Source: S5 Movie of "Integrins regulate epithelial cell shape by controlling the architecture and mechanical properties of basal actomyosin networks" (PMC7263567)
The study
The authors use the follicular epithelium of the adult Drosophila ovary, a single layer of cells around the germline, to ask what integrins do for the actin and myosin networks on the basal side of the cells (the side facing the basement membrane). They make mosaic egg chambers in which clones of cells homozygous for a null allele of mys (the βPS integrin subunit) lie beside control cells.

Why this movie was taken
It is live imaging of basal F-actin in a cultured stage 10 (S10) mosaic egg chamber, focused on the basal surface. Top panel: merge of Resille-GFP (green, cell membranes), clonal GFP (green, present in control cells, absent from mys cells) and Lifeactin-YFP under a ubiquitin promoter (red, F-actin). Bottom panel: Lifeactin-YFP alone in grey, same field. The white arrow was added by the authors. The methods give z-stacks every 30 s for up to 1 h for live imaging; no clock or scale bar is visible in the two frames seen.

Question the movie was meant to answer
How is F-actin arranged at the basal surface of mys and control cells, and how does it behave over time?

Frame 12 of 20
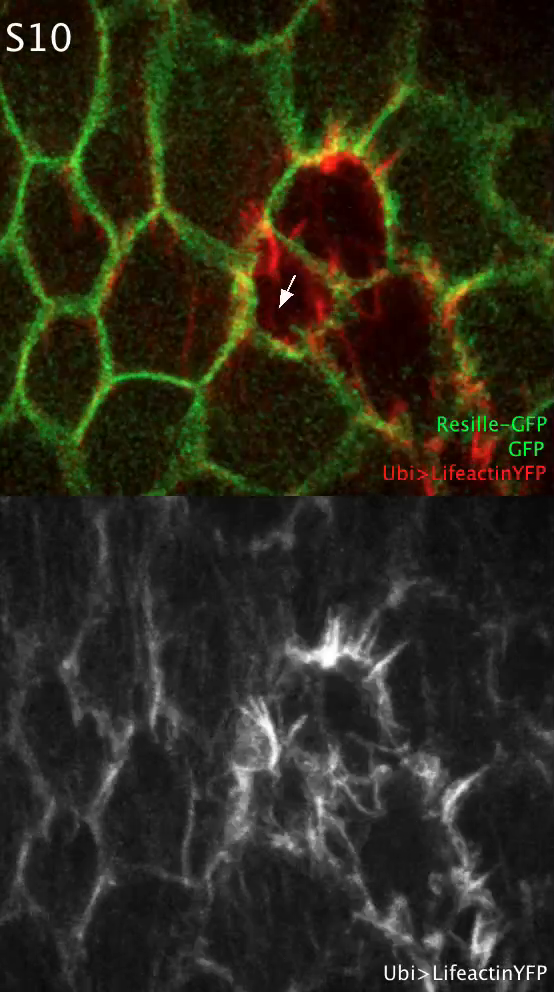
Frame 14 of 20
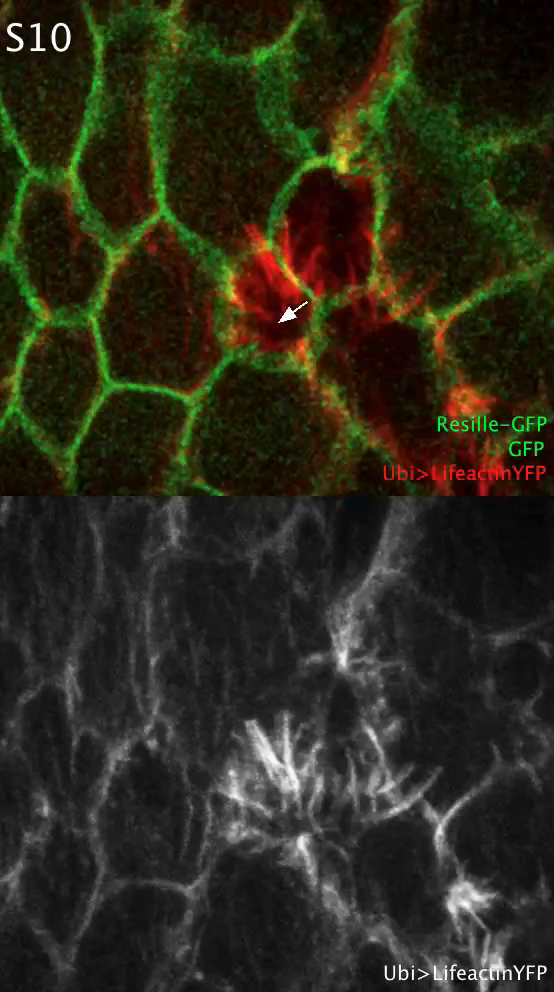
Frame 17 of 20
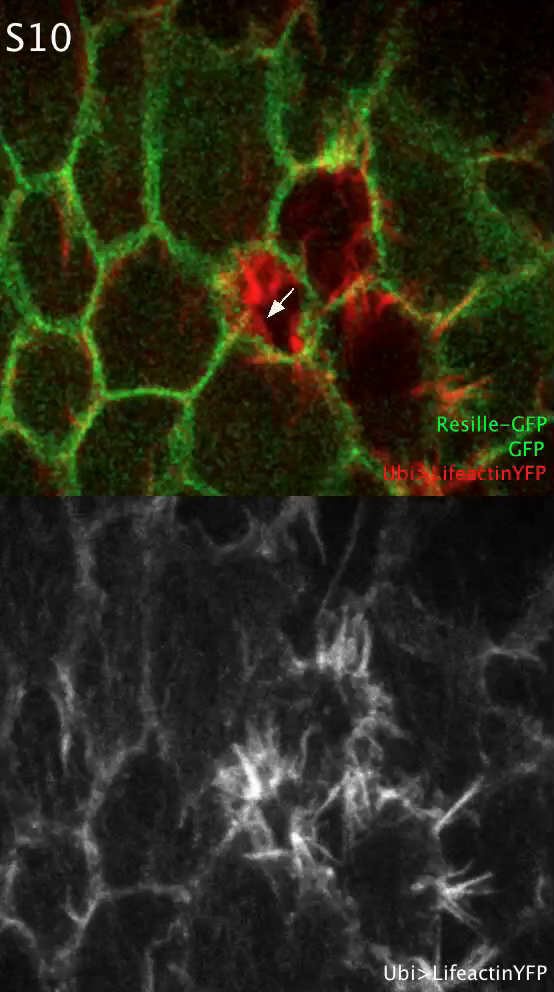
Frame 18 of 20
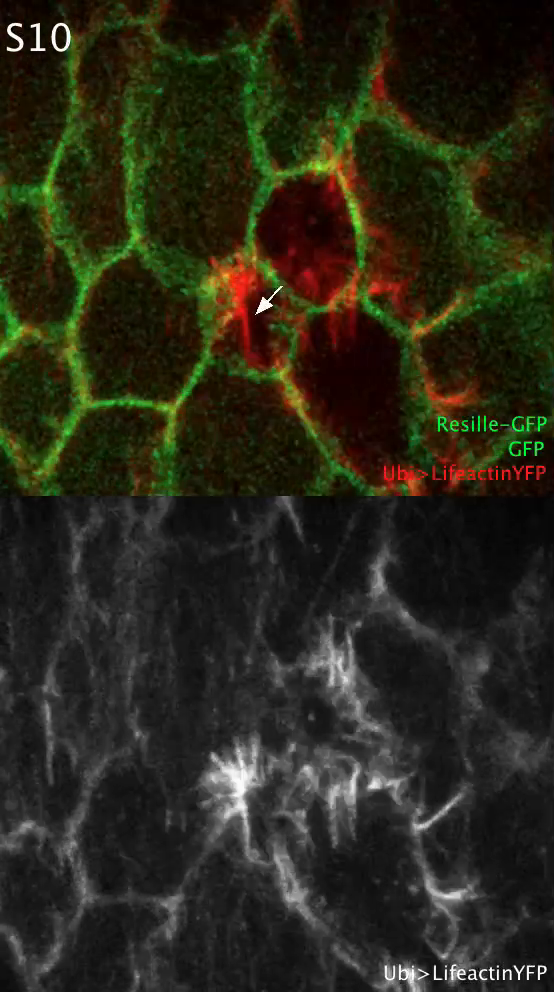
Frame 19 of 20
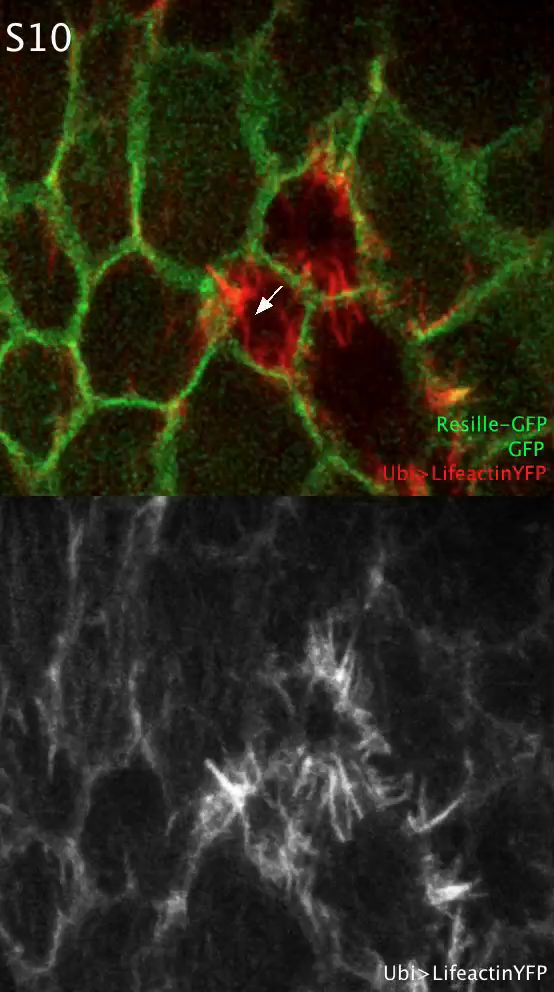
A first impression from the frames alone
One vertex acts as a repeating actin organiser, cycling through comb, stout bundles, clump, rosette and a single spike. Seen: bundles gather at this corner by frame 12, form a fan by frame 14, a few stout rods in frames 15-16, a clump in frame 17, a radial rosette with one focus in frame 18, and largely one outward spike in frame 19. Several rods seem to pass across the outline, with a long part inside and a short part outside. Inference: a vertex-bound nucleator or clustering centre persists while the filaments turn over. A focus with rods on both sides of the membrane position resembles an aster drawn together by myosin or a bundler, as much as a tuft of filopodia.

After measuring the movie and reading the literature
Actin bundles gather and regroup near cell corner
In one fly egg-chamber cell that lacks integrins, actin bundles near one corner regroup into fans, stout rods and a star, but in the last four frames the brightest gathering points lie away from the corner, so a fixed corner organiser is not supported.

The tests that would settle a corner organiser (a tagged nucleator or bundler, a vertex marker, faster frames, FRAP) could not be run, and the three other movies opened could not test the pattern (0 of 3). What follows rests on one cell in 19 frames.

Follicle cells lacking integrin lose much of their basal stress-fibre actin and grow bright bundles at their edges. The first reader thought that one corner of the arrowed cell persists as an organiser while the bundles turn over.

The shapes are there. From frame 11 to 19, bundles near the upper left make a fan, stout rods crossing the outline, a clump, a rosette and a star with one main spike. Brightness is nearly steady and the panels are aligned.

A fixed corner focus is not supported. Among the brightest actin peaks, the one nearest the mys-mys-control corner is 2 px away in frames 12-13 and 10-13 px in 14-15, but 27-48 px in all four of frames 16-19. The first reader named such independent movement as refuting. Actin around this corner is no more stable than at three of the other four, and another mutant cell's corner makes similar shapes. The sequence occurs once, so no cycle is shown.

Some measurements point the other way. This corner is the brightest of five in 11 of 19 frames, with one tie, and a bundle-convergence peak lies within 23 px of it in 5 of 9 frames. Fans were also visible there at frames 8 and 10. A preference for this region is therefore real; the edge beside the corner stays near 1.4 times the perimeter mean in both halves of the movie.

The simplest account is that these are the dynamic inward protrusions the paper reports, regrouping along a favoured edge. How they regroup is untested. Rods crossing the outline need no aster: follicle cells at S9-S10B have filopodia that penetrate the neighbour's cortex, though these are polarised and shorten at S10B. A mobile star-like node remains possible, as HeLa cells make Arp2/3-driven stars.

The source shows these forms without discussing them. By eye, its Fig 2A merge is movie frame 16 and its grey panel A'' is frame 2, so the two should not be compared bundle by bundle. The authors told reviewers that protrusions emerge uniformly from the membrane; in this cell actin is uneven, but only two of its three mys-control sides are brighter than the mys-mys sides, so no rule by border type follows.

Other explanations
1. Persistent nucleator or clustering centre at the vertex. For: peak within 2 px at f12-13, V1 brightest corner in 6 of 9 frames, convergence peak within 23 px in 5 of 9. Against: listed peaks 27-48 px or more away in f16-19, patches no more stable than at V2-V4. A brightness peak need not mark where filaments are nucleated, so it is not excluded; tests needed (Ena, Dia, Fascin or Arp2/3 imaging with a vertex marker, FRAP, faster frames) cannot be run. About 0.10.
2. Mobile aster or star drawn together by a bundler, Arp2/3 or motor. For: radial nodes at f18-19. Against: no such protein imaged with actin here; the authors report no myosin in the protrusions; one travelling node is not distinguished from several forming in turn. About 0.14.
3. Retained whip-like structures. For: vertex-associated and increased in mys at S7. Against: rotation has ended by S10 and the authors separate the two. About 0.05.
4. Projection of bundles from two cells at different depths. For: z-stacks were taken, and Lifeactin marks all cells, so a rod crossing the outline cannot be given to one cell. Against: does not by itself explain the changing order. As sole cause about 0.03; it may contribute to any of the above.

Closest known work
Nearest: PMC7263567 (source, opened): same clone and protrusions; left over are only the position and shape sequence near one corner of one cell. PMC7174421 (opened by keyword): S9-S10B follicle cells have Enabled-marked, Cdc42-dependent intercellular filopodia that penetrate the neighbour's cortex, so rods crossing an outline are not unexpected; differs: DV-polarised, radiating from medial stress fibres, shortening at S10B, not integrin mutant. PMC5316839 (opened by keyword): vortices, stars and asters in HeLa basal cortex, driven by Arp2/3 not myosin; similar shapes, single cultured cells. PMC9752845 (opened by keyword): Parvin/ILK in egg chambers; the one passage returned does not describe such protrusions. PMC6894751 (search result only): Sidekick at tricellular vertices. Ref 11 on whips was not read.

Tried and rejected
Bleaching, saturation, repeated frames and panel misregistration: excluded for f1-19. Focus shift not checked. Orientation voting: many convergence points per frame and no positive control, so weak evidence; it cuts both ways (V1 top score in 5 of 19 frames, but a peak within 23 px in 5 of 9). Corner patches: V1 not specially stable, although more stable than V5. Repeat in S1, S3, S6: not testable. My first draft said mys-control borders are brighter than mys-mys borders; a check does not bear this out. Side means worked out from that output are 1.17, 1.21, 0.82 (mys-control) and 0.93, 0.86 (mys-mys) in f1-10, and 1.19, 1.11, 0.90 versus 0.82, 0.97 in f11-19, so only 2 of 3 mys-control sides are brighter. Withdrawn. It also said the voting score favoured V1 in about a third of frames; the count is 5 of 19. Corners are hand-marked to several pixels.

